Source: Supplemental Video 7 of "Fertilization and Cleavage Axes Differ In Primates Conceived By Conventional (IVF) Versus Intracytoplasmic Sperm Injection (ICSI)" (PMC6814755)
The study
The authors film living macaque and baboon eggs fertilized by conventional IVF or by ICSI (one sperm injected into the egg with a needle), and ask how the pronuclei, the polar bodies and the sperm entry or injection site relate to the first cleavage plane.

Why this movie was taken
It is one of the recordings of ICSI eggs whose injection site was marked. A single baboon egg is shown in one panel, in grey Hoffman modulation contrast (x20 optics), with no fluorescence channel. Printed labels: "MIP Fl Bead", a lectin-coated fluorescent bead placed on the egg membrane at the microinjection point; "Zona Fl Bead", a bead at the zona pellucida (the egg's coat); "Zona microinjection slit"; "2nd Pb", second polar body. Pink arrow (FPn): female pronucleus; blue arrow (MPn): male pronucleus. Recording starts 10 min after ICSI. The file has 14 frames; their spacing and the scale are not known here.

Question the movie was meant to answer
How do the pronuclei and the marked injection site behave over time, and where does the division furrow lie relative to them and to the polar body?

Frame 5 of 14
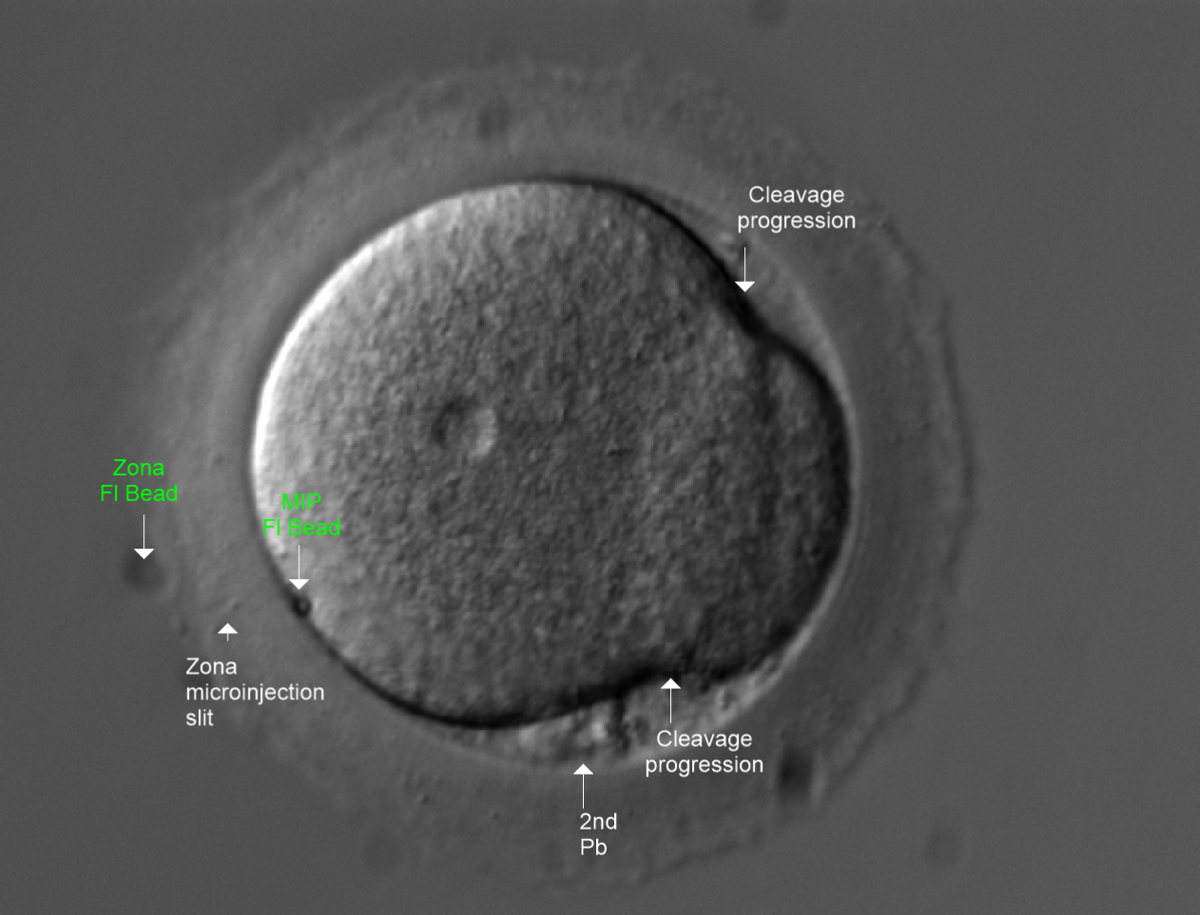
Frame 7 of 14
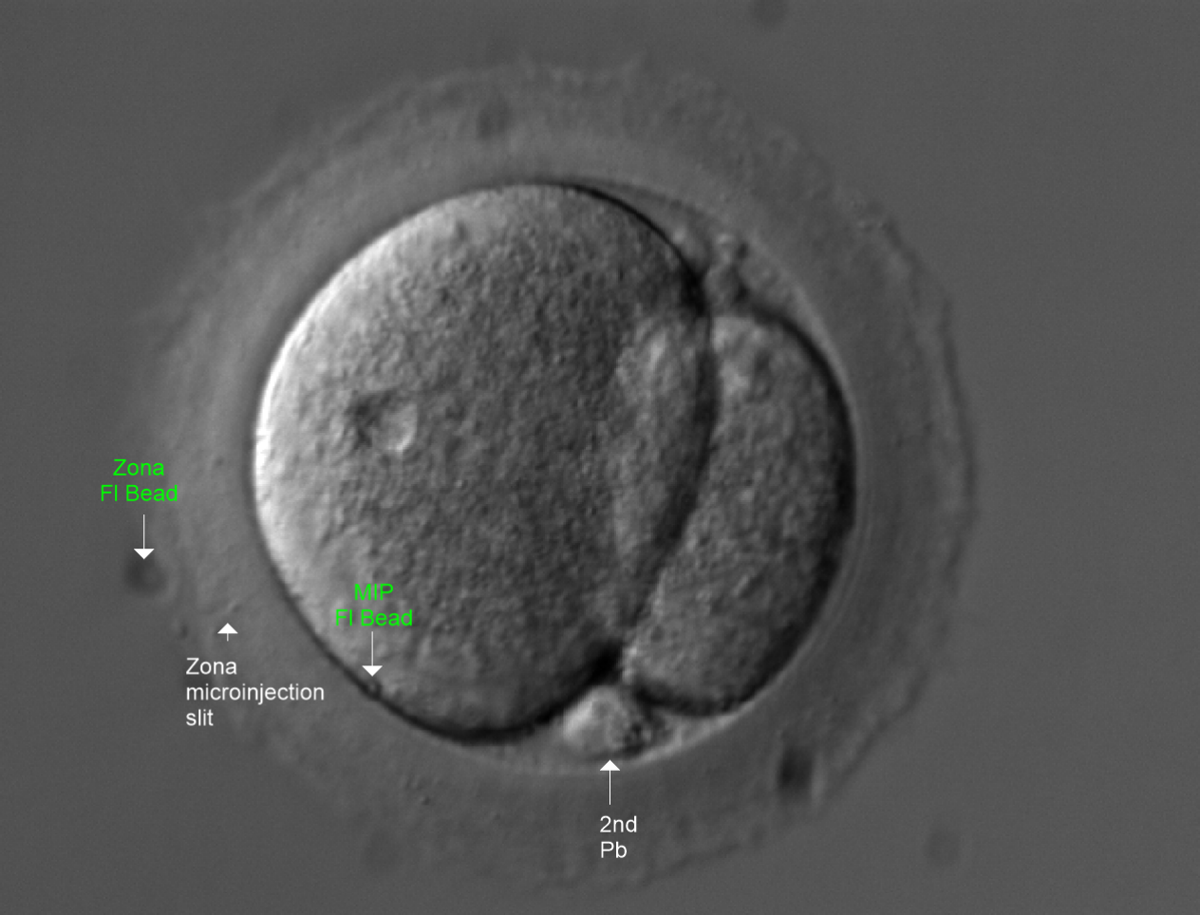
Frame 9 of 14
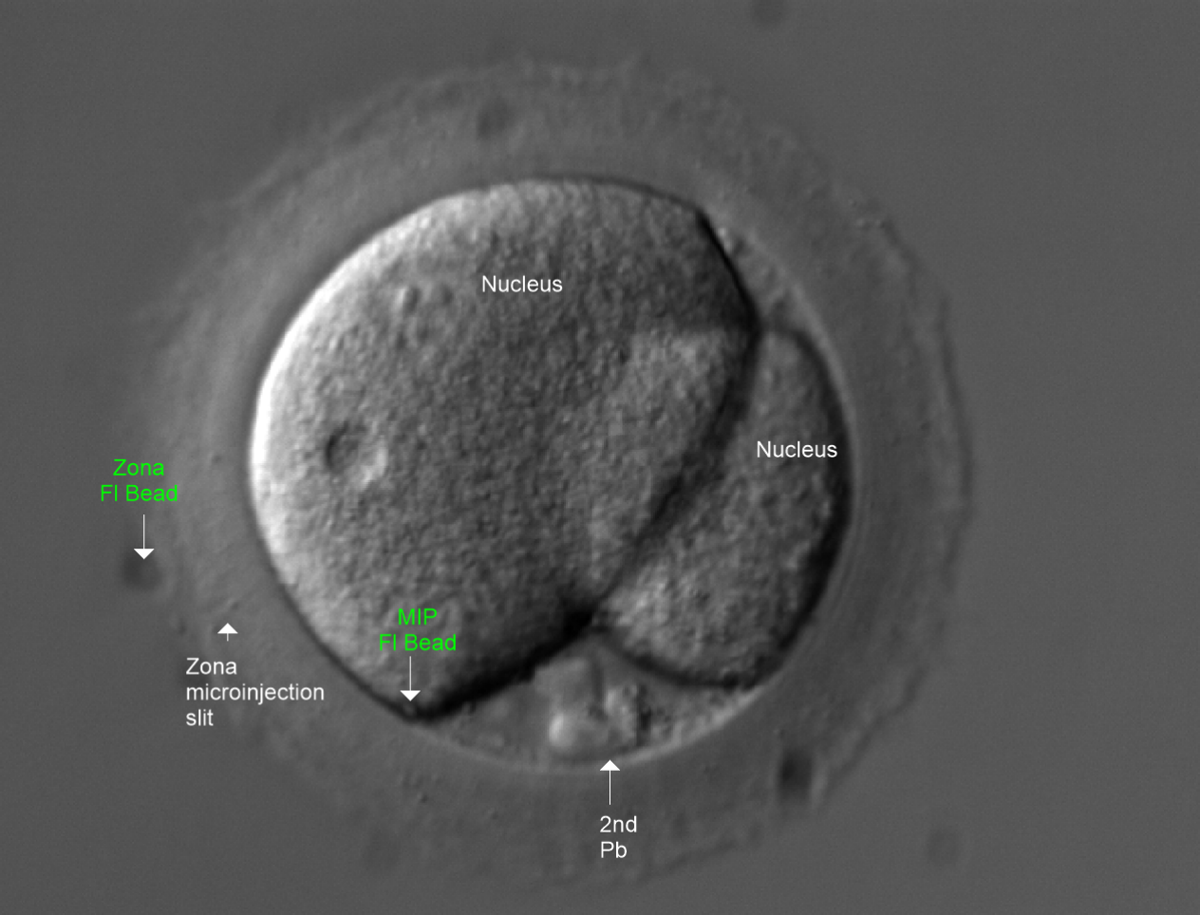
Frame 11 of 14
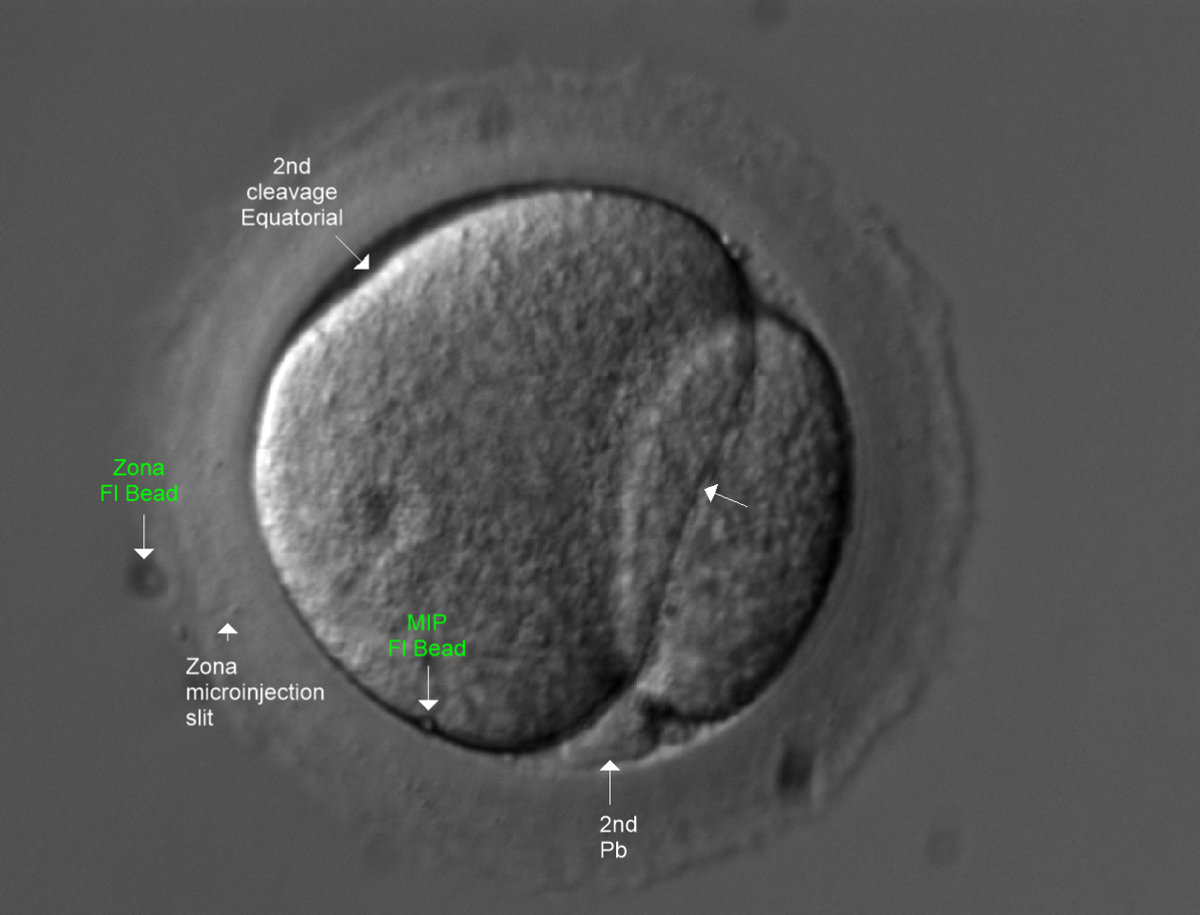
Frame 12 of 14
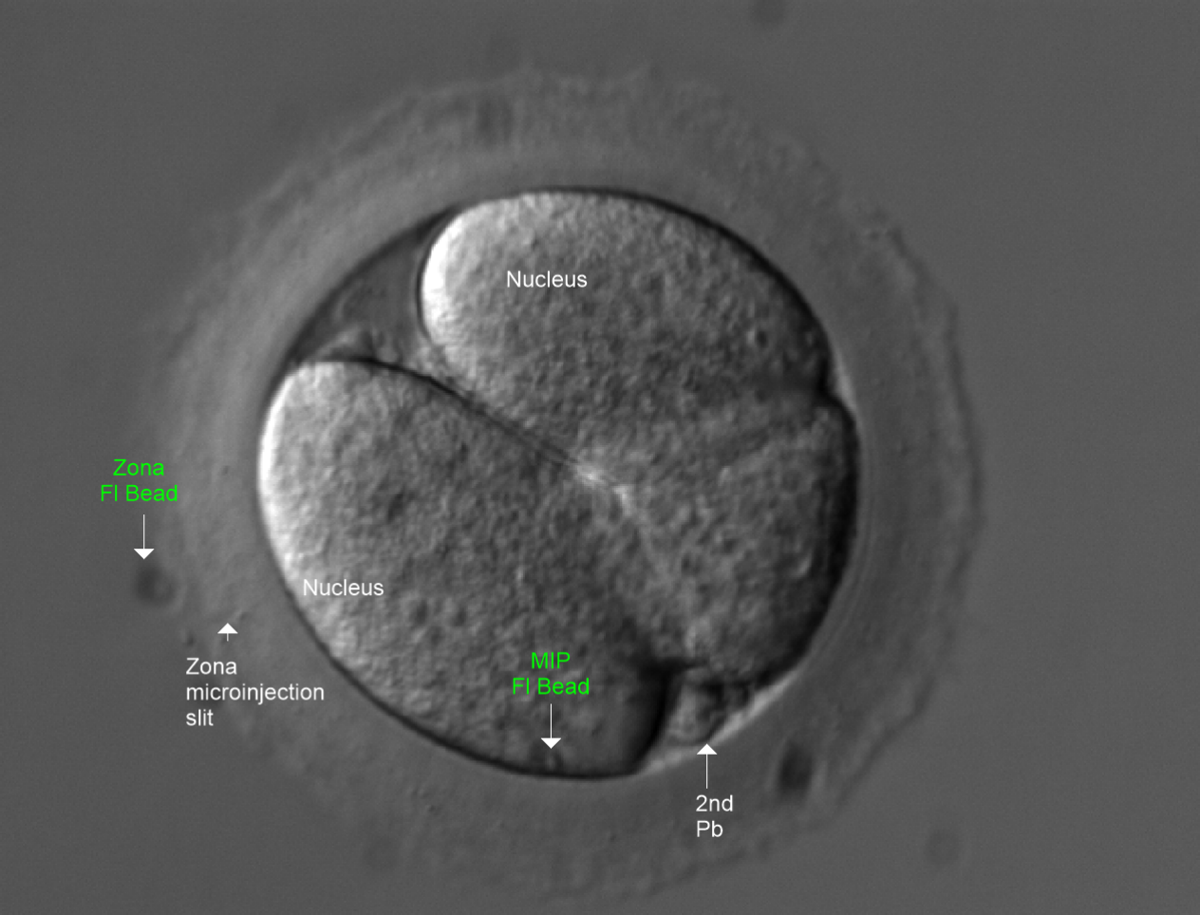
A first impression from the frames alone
The injection bead travels about 60 degrees, mainly in two steps that accompany the two cleavages of the cell carrying it. Seen: the bead barely moves through the pronuclear stage, moves toward the first cleft in frames 5-8, pauses in frames 8-11, then its label jumps again at frame 12 as the larger blastomere divides. The zona markers stay fixed. Inference: surface movement seems gated by cytokinesis, by cortical flow, blastomere rotation or reshaping. The bead therefore stops reporting the original injection site after first cleavage. The second step relies partly on the authors' label, because the bead itself is hard to see late on.

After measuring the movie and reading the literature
Injection-site bead moves to the first cleft
In one dividing baboon egg, a tiny bead put at the sperm injection site slid about 35 degrees round the surface during the first division, as the authors report; a further jump of about 26 degrees around the second division rests on the authors' label, because the bead cannot be told from background there.

The first of the two steps is real and the second is not established from the pixels. A template search along the egg contour ranks the labelled bead 1st to 3rd in frames 5-8 and 1st in frame 11, but 24th of 37 and 20th of 33 in frames 12 and 13, and last in frame 14. By eye a faint round feature lies under the label in frames 12-13. The late jump is therefore one event in one egg, placed by the authors' own label.

Measured about the inner zona, the bead stays at 22-24 degrees in frames 1-4, moves 35 degrees in frames 4-8 as the first furrow cuts in, and gains 4 degrees to frame 11. With the label taken as right, it is 26 degrees farther on in frame 12. Moving the circle centre and picks changes these by only 2-3 degrees. Debris on the zona stays within 1 px, so stage drift is not the cause, though the zona bead shifts by up to about 17 px.

Movement toward the first furrow is the authors' result. The abstract says membrane flow carries the injection site into the furrow, and Fig. 4A shows this egg with an arrow for it. It is seen in 2 of 2 bead movies: in Video 6 both beads are still until cleavage begins. Surface flow is the likely cause but was not tested. A vacuole in this egg moves the opposite way, which suits surface inflow with return flow inside, yet the bead-vacuole pair would also fit a rotating cell.

The early stillness needs correcting. In frames 2-3 the bead is off the membrane, and the legend says it detached and was re-engaged before mitosis. It was thus a weakened marker of the exact injection site before the first cleavage, not only after it.

For the second step the measurements are mixed. The bead-to-first-cleft gap widens from 39 to 48 degrees over frames 8-11, then falls to 31 and 16, the last fall coming from the cleft and not the bead. Distance to the second furrow's outer end rises, but distance to its line falls slightly, so I withdraw the claim that the bead moves away from it. Fig. 4C1 marks the end position beside the polar body, but the bead is not visible to me at that size. The frames are a selection from 40.5 h, so pause and jump are not speeds, and gating by second cytokinesis is untested.

Beads drawn to a furrow are known in Dictyostelium. What is left as new is small: the angles and a possible second move. Fluorescence tracking of several beads through second cleavage would decide it.

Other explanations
(a) Blastomere rotation in the zona: about 25% for step one, not excluded. The two beads of Video 6 moving independently speaks against it in that egg.
(b) Detachment, slipping and re-attachment: seen in f2-3 and stated in the legend; authors report detachment and re-attachment later. About 30% for step two; unlikely in f5-8, where the bead stays on the contour.
(c) Label on the wrong feature in f12-14: about 25%, raised after the failed search.
(d) Flow to the second furrow: not supported and not excluded. The distance to its outer end rises from 442 to 482 px, but the perpendicular distance to the f12 furrow line falls slightly, 294 to 279 px, a change too small to read. My first draft's claim that the bead moves away from the second furrow is withdrawn.
(e) Stage drift: excluded.

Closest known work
Nearest: PMC6814755 (opened, source): same egg, first step and end position reported. Left as new: only the angles and a possible, unverified second move.
PMC6562445 (opened, Dictyostelium): attached beads always moved toward the cleavage furrow, attributed to cortical flow; same as step one, different organism.
PMC8713988 (opened, mouse and some abnormal human): polar-body base moves with the surface, slightly deeper cytoplasm flows outward, and the 2-cell stage is read as rolling about its axis; no surface bead in passages read.
PMC6803361 (opened, C. elegans): rotational cortical flow under compression; different system.
PMC6521525 (opened, human): blastomere bouncing, wobbling and rolling after first division; no surface marker.
PMC11741683 (opened, mouse): no bead-flow passage found.
The earlier rhesus bead study (ref. 30 of the source) is known only from its citation; not opened.

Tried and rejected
Zona-strip phase correlation gave inconsistent shifts, because labels and the egg contour enter the strips; replaced by fixed debris. Local bead templates were ambiguous in faint frames. The contour-wide search failed in f9, 10, 12, 13 and 14; in f10 and f14 label masking was not tested as a reason. The vacuole template lost its target in f12, so rotation could not be tested for step two. The bead-vacuole rigid test was inconclusive. "Away from the second furrow" was dropped after the perpendicular distance showed no rise. In Video 6 some template scores are low (0.47-0.77 in f1-7 for the off-target bead), though positions are stable.

